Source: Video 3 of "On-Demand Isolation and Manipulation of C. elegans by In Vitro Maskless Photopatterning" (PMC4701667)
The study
The authors build a projector-based microscope that shines patterned UV light (about 365 nm) onto a light-curable hydrogel (PEG-DA) on NGM agar plates, so that solid microstructures can be made while live C. elegans are being watched, and test what can be built and how worms behave with it.

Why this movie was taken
It is the demonstration of freehand control. A researcher draws a series of dots on a tablet; each is scaled down (50x in the paper's schematic), projected through the microscope and cured into the hydrogel, with the aim of confining a chosen worm. Single panel, white-light colour camera view through the same optics, no fluorescent marker. The liquid is probably the paper's usual mix, 20% PEG-DA in water with the photoinitiator Darocur 1173. The delay from pen to projection is about 0.25 s and curing takes about 1 s. The movie is labelled 8x (presumably sped up); no clock or scale bar is printed. Strain, worm stage and objective are not stated.

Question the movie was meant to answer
Can hand-drawn input be turned into hydrogel features in real time near a live worm, and what happens to the worm's freedom to move?

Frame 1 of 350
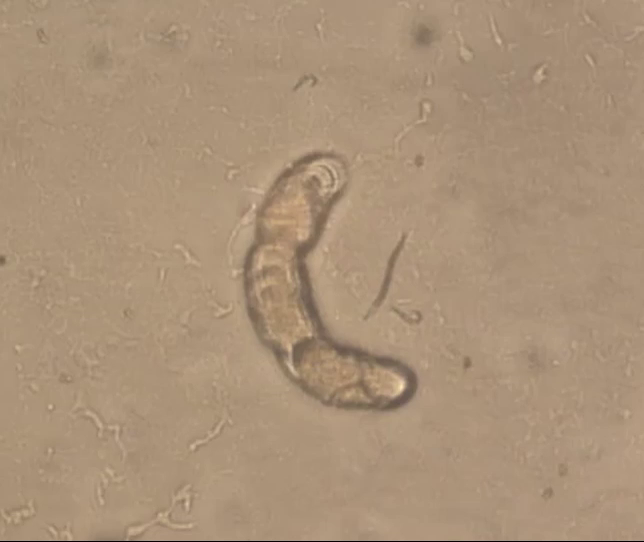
The system is a live nematode, presumably *C. elegans*, in liquid hydrogel precursor on agar, beside a short arc of gel that has already been cured. The worm is the thin, dark rod inside the arc, tapering at both ends and clearer over roughly the last fifth toward one end. It moves by contracting dorsal and ventral body-wall muscles in alternation, while motor neurons relax the side opposite each contraction. The muscles work against a pressurised body inside an elastic cuticle, so each bend must push on the surroundings to produce travel. The precursor yields; once UV splits the photoinitiator into radicals, PEG-DA chains crosslink into a solid that should not. The experiment asks whether hand-drawn dots can take away the worm's room to bend and advance. UV is itself a possible stimulus, since worms avoid short-wavelength light through the receptor LITE-1 (PMC7755287).

The worm is still unconfined, because the arc closes off only one side. Its slight S fits muscles shortened on opposite sides along the body, though a single frame cannot show whether it is moving. The thick arc is gel rather than an animal: its outline is blunt and lobed, and the sharp internal boundaries are probably seams between overlapping dots. A small hooked object beside the worm, less than half its length, may be a young larva or debris; a change of shape would decide.

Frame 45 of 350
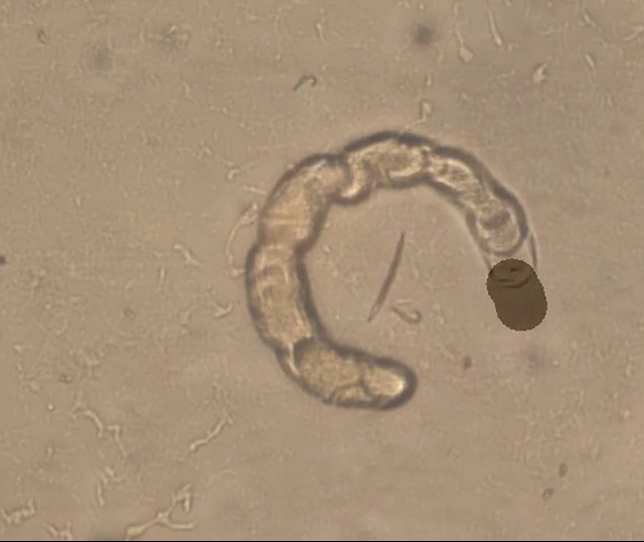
The gel wall is lengthening around the worm. Its older part stays fixed while its free end extends just behind the sharp dark discs, which are probably an overlay of the drawn dots. Where UV lands, radicals from the photoinitiator link the acrylate ends of PEG-DA into a network. Faint rims appear first, a few frames after a dot, then thicken and join the wall, as expected if crosslinking raises the refractive index locally and dissolved oxygen quenches stray radicals outside the spot.

The worm inside the arc changes shape while the wall does not, so the rod is the animal. It straightens from a slight S into a shallow bow, mostly in the first half of the interval, and shifts only a little, so it seems to be making weak body bends without travelling. It neither touches the wall nor flees, although light is aimed at the wall rather than its body; viscous precursor or ordinary quiescence could explain this. The worm's way out has narrowed to the remaining gap.

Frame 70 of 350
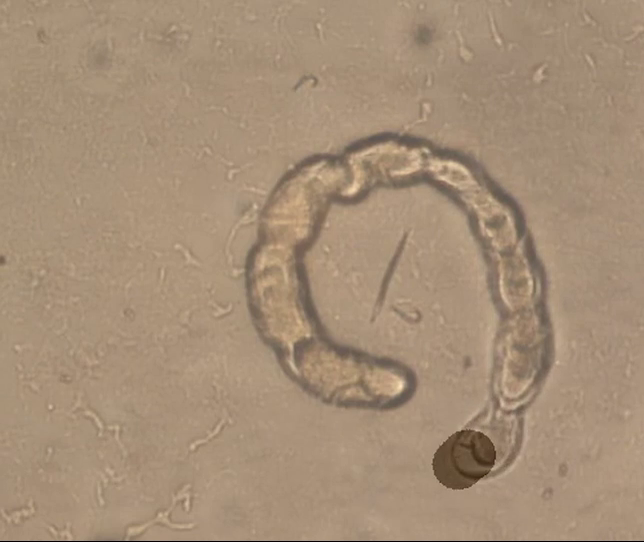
The hydrogel wall is narrowing the worm's exit by building from its growing end, which curves back below the enclosure. One drawn dot landed ahead of the wall on clear liquid. A faint rim then appeared at that same spot with thin strands reaching back to the wall, and further dots are now filling the join. This order supports reading the dark discs as the exposure pattern, with crosslinking following. The pale, thin neck there is probably younger or less fully cured than the thick-edged wall behind it.

The worm barely responds. It shifts slightly along its length relative to the small hooked object beside it, which keeps its shape and place, and its bow straightens. Weak muscle activity fits, but passive drift is not excluded. It neither turns nor retreats as nearby UV exposures continue, so avoidance is not evident. The remaining gap is still several body widths across: escape is being restricted, while its room to bend is untouched.

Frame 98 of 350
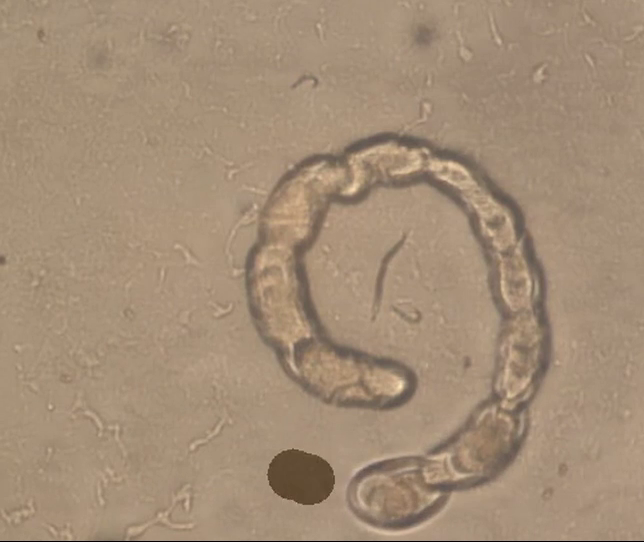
The wall is now passing outside its older free tip instead of closing on it. If drawing continues this way, the exit becomes a curved corridor rather than a sealed ring. The pale neck from the last note has become thick-edged, textured wall, supporting the idea that it was under-cured. The newest lobe repeats that course: an exposed patch of clear liquid first gains a thin rim, then a dense edge and mottled interior, probably as the network's crosslink density and optical contrast rise. Its junction with the older wall remains pale, perhaps because those dots overlapped little.

The worm, nearly straight before, bends by roughly 30 degrees along its upper half, mostly in the first dozen frames of the interval, then holds it. Both ends stay nearly in place and the small hooked object beside it does not change, so local body-wall muscle contraction explains this better than drift. The bend yields no travel. Without wall contact, confinement is not what limits the worm; a UV response remains possible but untested.

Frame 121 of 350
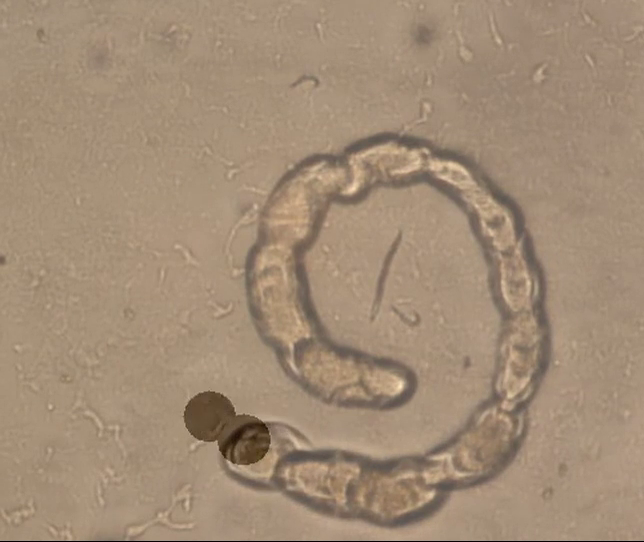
The larger worm is relaxing its bend, while the wall continues outside its older tip and turns along the outer flank, supporting the corridor reading. The angle in the worm's upper half opens gradually until the body is almost straight; the upper end swings sideways while the lower end barely moves. Muscle relaxation and elastic recoil of the cuticle could do this, as could contraction of the opposite side. The slow change and lack of a travelling wave argue against active swimming, and the worm still makes no headway.

The small hooked object beside it begins to uncurl slightly, its hook widening while the agar marks around it stay fixed. A change of shape in place fits a second, smaller worm, although slow flow flexing a limp strand is not excluded.

Each patch of gel appears after its dot: one marked area stays clear, then becomes a thin-rimmed, transparent lobe joined to the wall. Further dots overlap this lobe, whose interior becomes textured, probably as added radicals crosslink remaining acrylates. Its faint outer fringe may be weakly cured gel. Debris stays visible through the discs, supporting an overlay. The exit is longer but open, and the worm has not tested it.

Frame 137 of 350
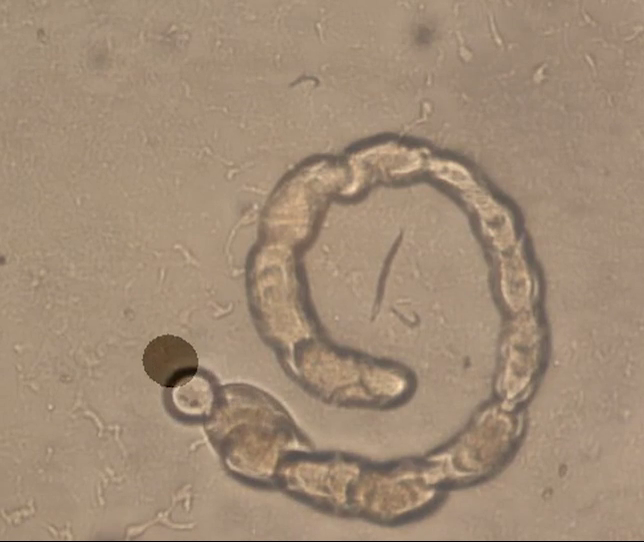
The gel wall is extending outside its older tip in separate steps: an isolated post cures ahead of it, then further exposures join the two. The post appears as a faint-rimmed disc in clear liquid and its rim darkens within a frame, while the gap to the wall first shows only thin strands, then broad lobe. Crosslinking therefore starts wherever enough light lands, without needing existing gel as a seed.

The post gives a clean view of the delay. A dot marked that spot early in the interval, the liquid stayed clear for about five frames, and then a rim appeared with the same centre and almost the same width as the dot. The wait could be the exposure following the pen, or the time needed to use up dissolved oxygen, which inhibits PEG-DA curing (PMC9268728). The mark may therefore be a pen preview with the light arriving later, and clear liquid just after a mark does not mean that the dose failed.

The larger worm stays almost straight and in place, its outline changing too little to count as a bend. It is free to move, so its stillness is not caused by the wall. The newest mark veers away from the older wall, so the corridor is lengthening and flaring, still open.

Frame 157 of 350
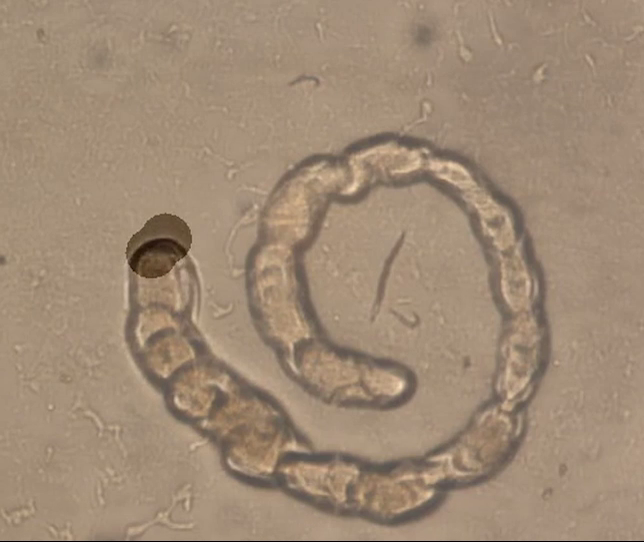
The wall is growing up the outer flank of its older arm, turning the worm's exit into a longer spiral passage. The last note's flare was only a bend: the new arm has straightened to run beside the older one, and the latest mark leans back toward it.

The gel follows each exposure with a lag. Marked liquid ahead of the tip is still clear at first, then becomes a pale, thin-rimmed sleeve. The lobe behind it gains a dense edge and mottled interior, while its old front persists as a curved seam. Probably each exposure halts before the acrylates are used up, leaving a step in network density where the next dot overlaps. Debris between the arms stays put, so local curing fits better than gel being pushed along by flow.

The worm stays bowed in the same place, with no measurable bend or travel. Its passage remains several body widths wide, so lack of effort, not contact, still accounts for its failure to leave.

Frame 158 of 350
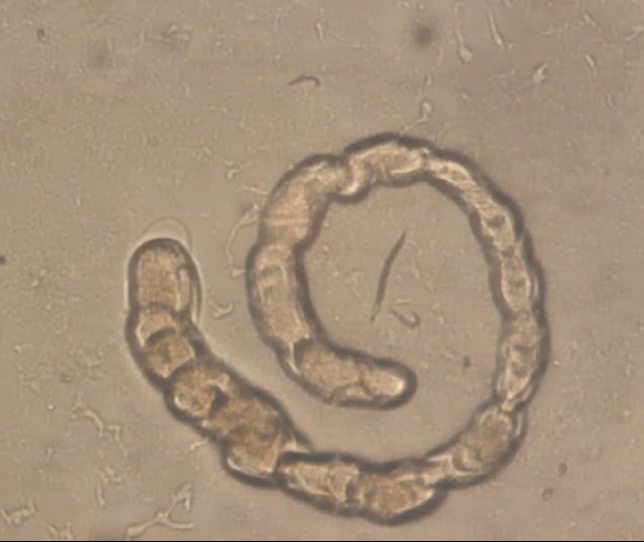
The newest exposure has begun to gel. With the drawn marks gone, a faint rim stands ahead of the wall's tip, tracing the outline of the upper mark, while the liquid inside it still looks clear. This is the best match yet between a mark and its gel, and it supports reading the marks as the exposure pattern rather than only a pen preview. The weak rim probably means a sparse network barely different in refractive index from the precursor, though the mark's edge could have hidden it one frame earlier.

The dense tip has not advanced: its curved front was already visible through the lower mark. Behind it, the pale sleeve now has darker sides and a more mottled interior, consistent with continued crosslinking, although video refresh could exaggerate so abrupt a change.

The worm keeps the same shallow bow and position. Over this single frame that says little about its behaviour, and its passage remains open.

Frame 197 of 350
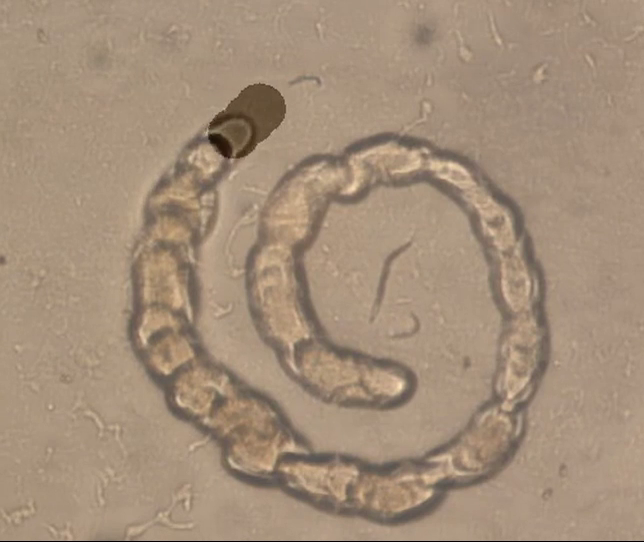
The larger worm bends again, as the gel wall extends its exit passage into a spiral that now curves over the older arm. Its upper half kinks progressively through the first half of the interval and holds near 40 degrees, while its lower end barely moves. The same region angled earlier and relaxed, so repeated local body-wall contraction fits better than drift. Which end is the head is unresolved. The bending end is dark almost to its tip, whereas the quieter end is clear like a pharynx region, so exploratory head bends cannot be assumed. No travelling wave or progress follows. The bend occurs without wall contact, and a UV response cannot be ruled out.

The small curled object beside it, which had been uncurling slightly, opens from a hook into a C late in the interval. This strengthens the reading of a small larva, though a loose strand flexing in flow is still possible.

The gel repeats its sequence: a faint outline ahead of the tip becomes a dense front at the same place, supporting local curing. A pale flap on the wall's inner side is probably weakly crosslinked gel, slightly narrowing the still-open passage.

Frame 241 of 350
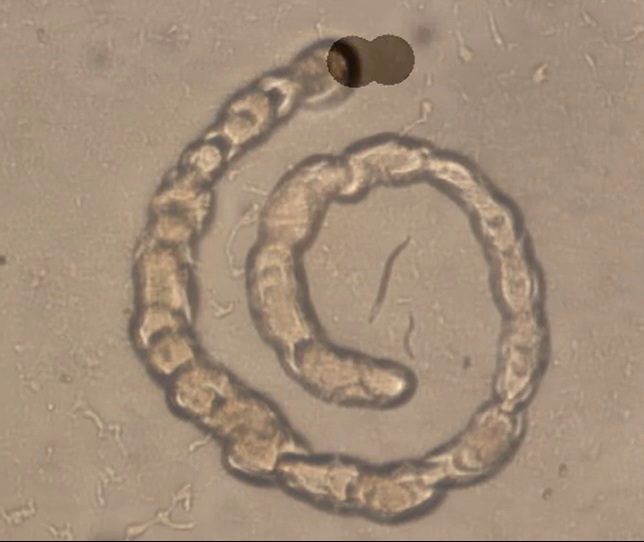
The smaller worm is probably bending inside the enclosure: it opens from a C, straightens, then curves into a shallow S. One end stays in place while the other sweeps round to the edge of the wall's older tip, touching or nearly touching it, and then curves away along it. Changing local curvature fits a larva contracting opposite sides of its body better than a rigid fragment turning, although flow could still flex a limp strand. If the touch is real, it is the first contact between an animal and the gel here.

The larger worm meanwhile relaxes its kink into a smooth, shallow curve, with little net travel. This repeats the earlier bend-and-relax cycle without gel contact, so the wall still does not explain its failure to leave.

The gel now arches over the older arm, lengthening the spiral. A pale outline becomes a dense-edged lobe, then a tapered neck receives another lobe. A small curved object outside the enclosure is engulfed where this gel forms. It had slowly flattened from a hook beforehand, so it may have been another larva, but it cannot be identified as a worm. Several marks farther ahead still leave clear liquid, in one place for longer than earlier gel took to appear, so curing there is slower or has not begun. The passage remains open.

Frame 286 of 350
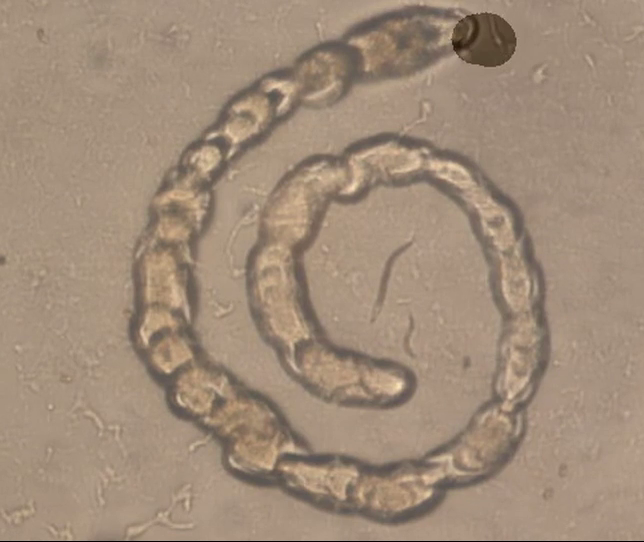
The larger worm bends its upper half again while the gel wall lengthens the spiral beyond the crown of its older arm. Its shallow curve tightens by about 10 degrees within a few frames into a distinct kink that then holds; the lower end stays almost in place. This third bend in the same region favours repeated local body-wall contraction over drift, but it again yields no travelling wave or progress. It coincides with curing of a large new lobe, so a UV response is possible, although one match cannot separate it from spontaneous movement. The smaller worm barely changes.

Ahead of the wall, an isolated post cures inside an area marked before this interval began: a ring forms in liquid that had stayed clear for about ten frames, then new gel engulfs it. The blurred speck at its centre was there all along, probably out-of-focus dirt, so it is not the gel's beginning. The post is only about two thirds as wide as a dot, so perhaps only the centre of the exposure passed the gelling threshold. Longer waits and smaller posts both suggest that curing is weaker here than earlier. The lobe starts thin-rimmed and clear, soon becomes dense and mottled, then gains a pale, tapered tip, consistent with continuing crosslinking. The passage remains open.

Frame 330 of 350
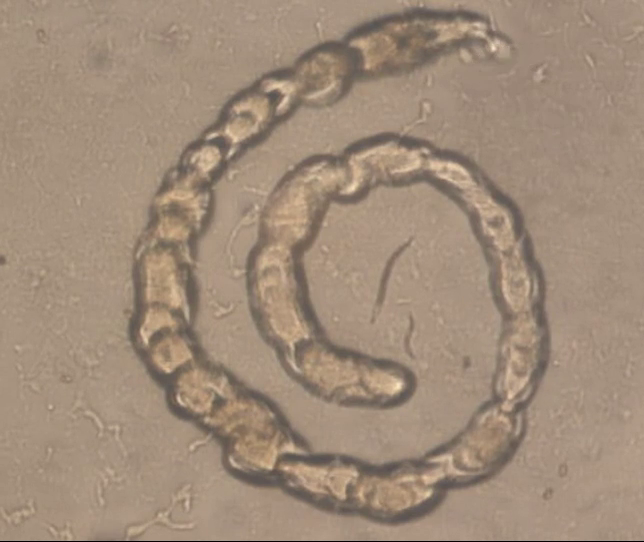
The gel wall nearly stops growing although drawing continues: dots keep covering its tip and the liquid beyond it, yet the end advances by less than one dot's width. It stays a pale, ragged cluster of thin-rimmed rings, smaller than the dots drawn there, and one ring at the front breaks into smaller bright beads. None gains the dense edge and mottled interior of earlier lobes. Farther on, marks running ahead along the spiral leave only clear liquid.

Too few dots cannot explain this, because liquid just beyond the tip is marked in more frames than dense earlier wall was. If the marks are exposures, each must now deliver less light or meet liquid that cures less readily. The projected pattern may be weaker or out of focus near the edge of its field, or this patch may hold less initiator and PEG-DA or more dissolved oxygen. The older wall keeps its shape, as expected of a crosslinked network.

The larger worm slowly softens its kink by several degrees, its lower end nearly fixed, while the smaller one barely changes. This could be muscle relaxation. Drawing is still under way, as it was when earlier kinks relaxed, so it says nothing for a UV effect. The spiral remains open, lengthening the way out without restricting the larger worm's bending, and that worm has not tested it.

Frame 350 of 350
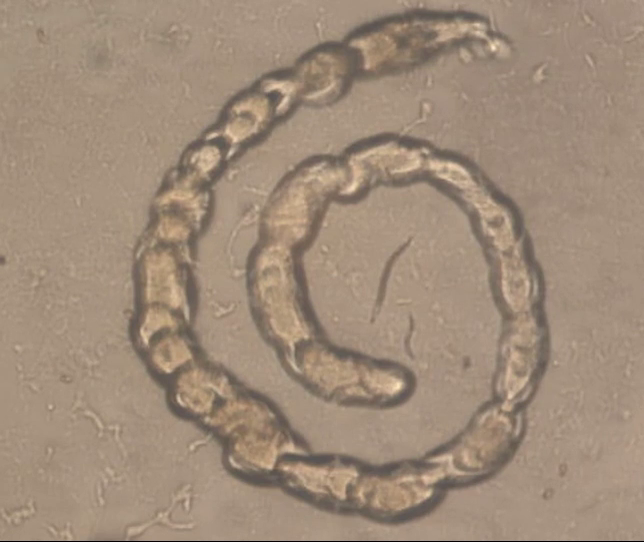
The system comes to rest: a last few dots fall on the tip and ahead of it at the start of the interval, then drawing stops, and neither the gel nor either worm changes shape beyond the flicker between frames. Those dots leave clear liquid even though the wait afterwards exceeds the delay that preceded most earlier gel, so failed curing, not just the end of drawing, set the wall's final length. The tip keeps its pale rings and beads, neither densifying nor dissolving. Once light stops, radicals probably terminate or are scavenged by oxygen within moments, leaving unreacted acrylates in a sparse but stable network.

The larger worm holds its shallow bow, so the slow relaxation in the last note has ended, and the smaller one keeps its slight S beside the wall's older tip. Quiet spells also occurred during drawing, so this short one says little about UV sensitivity. It could be quiescence, viscous load or poor health.

Hand-drawn input has thus become solid wall around live worms, but the spiral stays open. The larger worm never touched the gel or tried the exit, and the smaller one at most brushed the wall with one end, so the gel's power to restrain them is barely tested here.

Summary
Body-wall muscles bend a nematode by working against its pressurised body and elastic cuticle; the bends must push on the surroundings to yield travel. Here projected UV presumably splits the photoinitiator and crosslinks PEG-DA, giving the worm's liquid surroundings a solid wall. At frame 1 a short arc of gel stands beside the worm. By frame 98 the wall rounds the enclosure and passes outside its own older tip, and by frames 157–241 it climbs the outer flank and arches overhead as an open spiral. New gel usually starts clear and thin-rimmed, then becomes dense and mottled as further dots overlap it. From about frame 290 the tip stays sparse and almost stops advancing although dots continue until frame 332; nothing changes afterwards. The larger worm bends its upper half near frames 70–98, 160–190 and 260–286, relaxing at least partly after each bend, without travelling. A smaller, probable worm begins to uncurl near frame 108, opens fully between frames 181 and 241, and reaches the wall's edge near frames 225–238. No clock is printed, so these times are frame numbers.

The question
The movie answers this partly. Hand-drawn dots clearly become gel beside a probably live worm. Up to about frame 200, gel usually followed the first mark on clear liquid within 4–7 frames, and an isolated post at frame 128 matched a dot marked at frame 122 in place and size. The wait reached 10 frames or more for most marks between frames 225 and 277, and marks beyond the final tip never gelled. Without a clock or pen record these delays cannot be turned into seconds, so "real time" is supported only in sequence. The worms' freedom is reshaped, since walls block most directions and the way out becomes a long spiral corridor (frames 157–350). It is never sealed, and the larger worm neither touches gel nor tries the exit. The smaller one may brush the wall with one end, then curves away. The movie therefore does not show that gel restrains a worm.

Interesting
1. The larger worm bends repeatedly at one end, without a travelling wave or gel contact. This could be local exploration, weak UV avoidance or impaired locomotion. I am fairly confident of the bends, not of their cause or of which end is the head. In the study's S1 video a worm keeps making large bends while a wall cures around it, so curing liquid and UV need not silence a worm, though stage and dose may differ. Compare UV with sham light in wild-type and *lite-1* worms, and precursor with buffer, with and without photoinitiator.

2. Curing fades along the stroke. Early wall was dense where about 5 sampled frames carried a mark, yet the sparse tip was marked in 20–24 and liquid just beyond it stayed clear after 16. I am confident of the failure, not its cause. Uneven or defocused projection, depleted precursor, or oxygen could explain it; exposing a grid of equal dots over the field, and repeating it in fresh precursor, would separate these.

3. The smaller object changes from a hook (frame 1) to a shallow S (frames 241–350), suggesting a live larva that is easily mistaken for debris. Moderate confidence, because flow could flex a limp strand. A third curved object, outside the enclosure, slowly flattens between about frames 98 and 190 and is then engulfed by gel at frames 208–224. It may be another larva embedded in the wall; low confidence. Higher magnification could show a pharynx, and a touch test, or release from the gel and culture, would show whether either is alive.

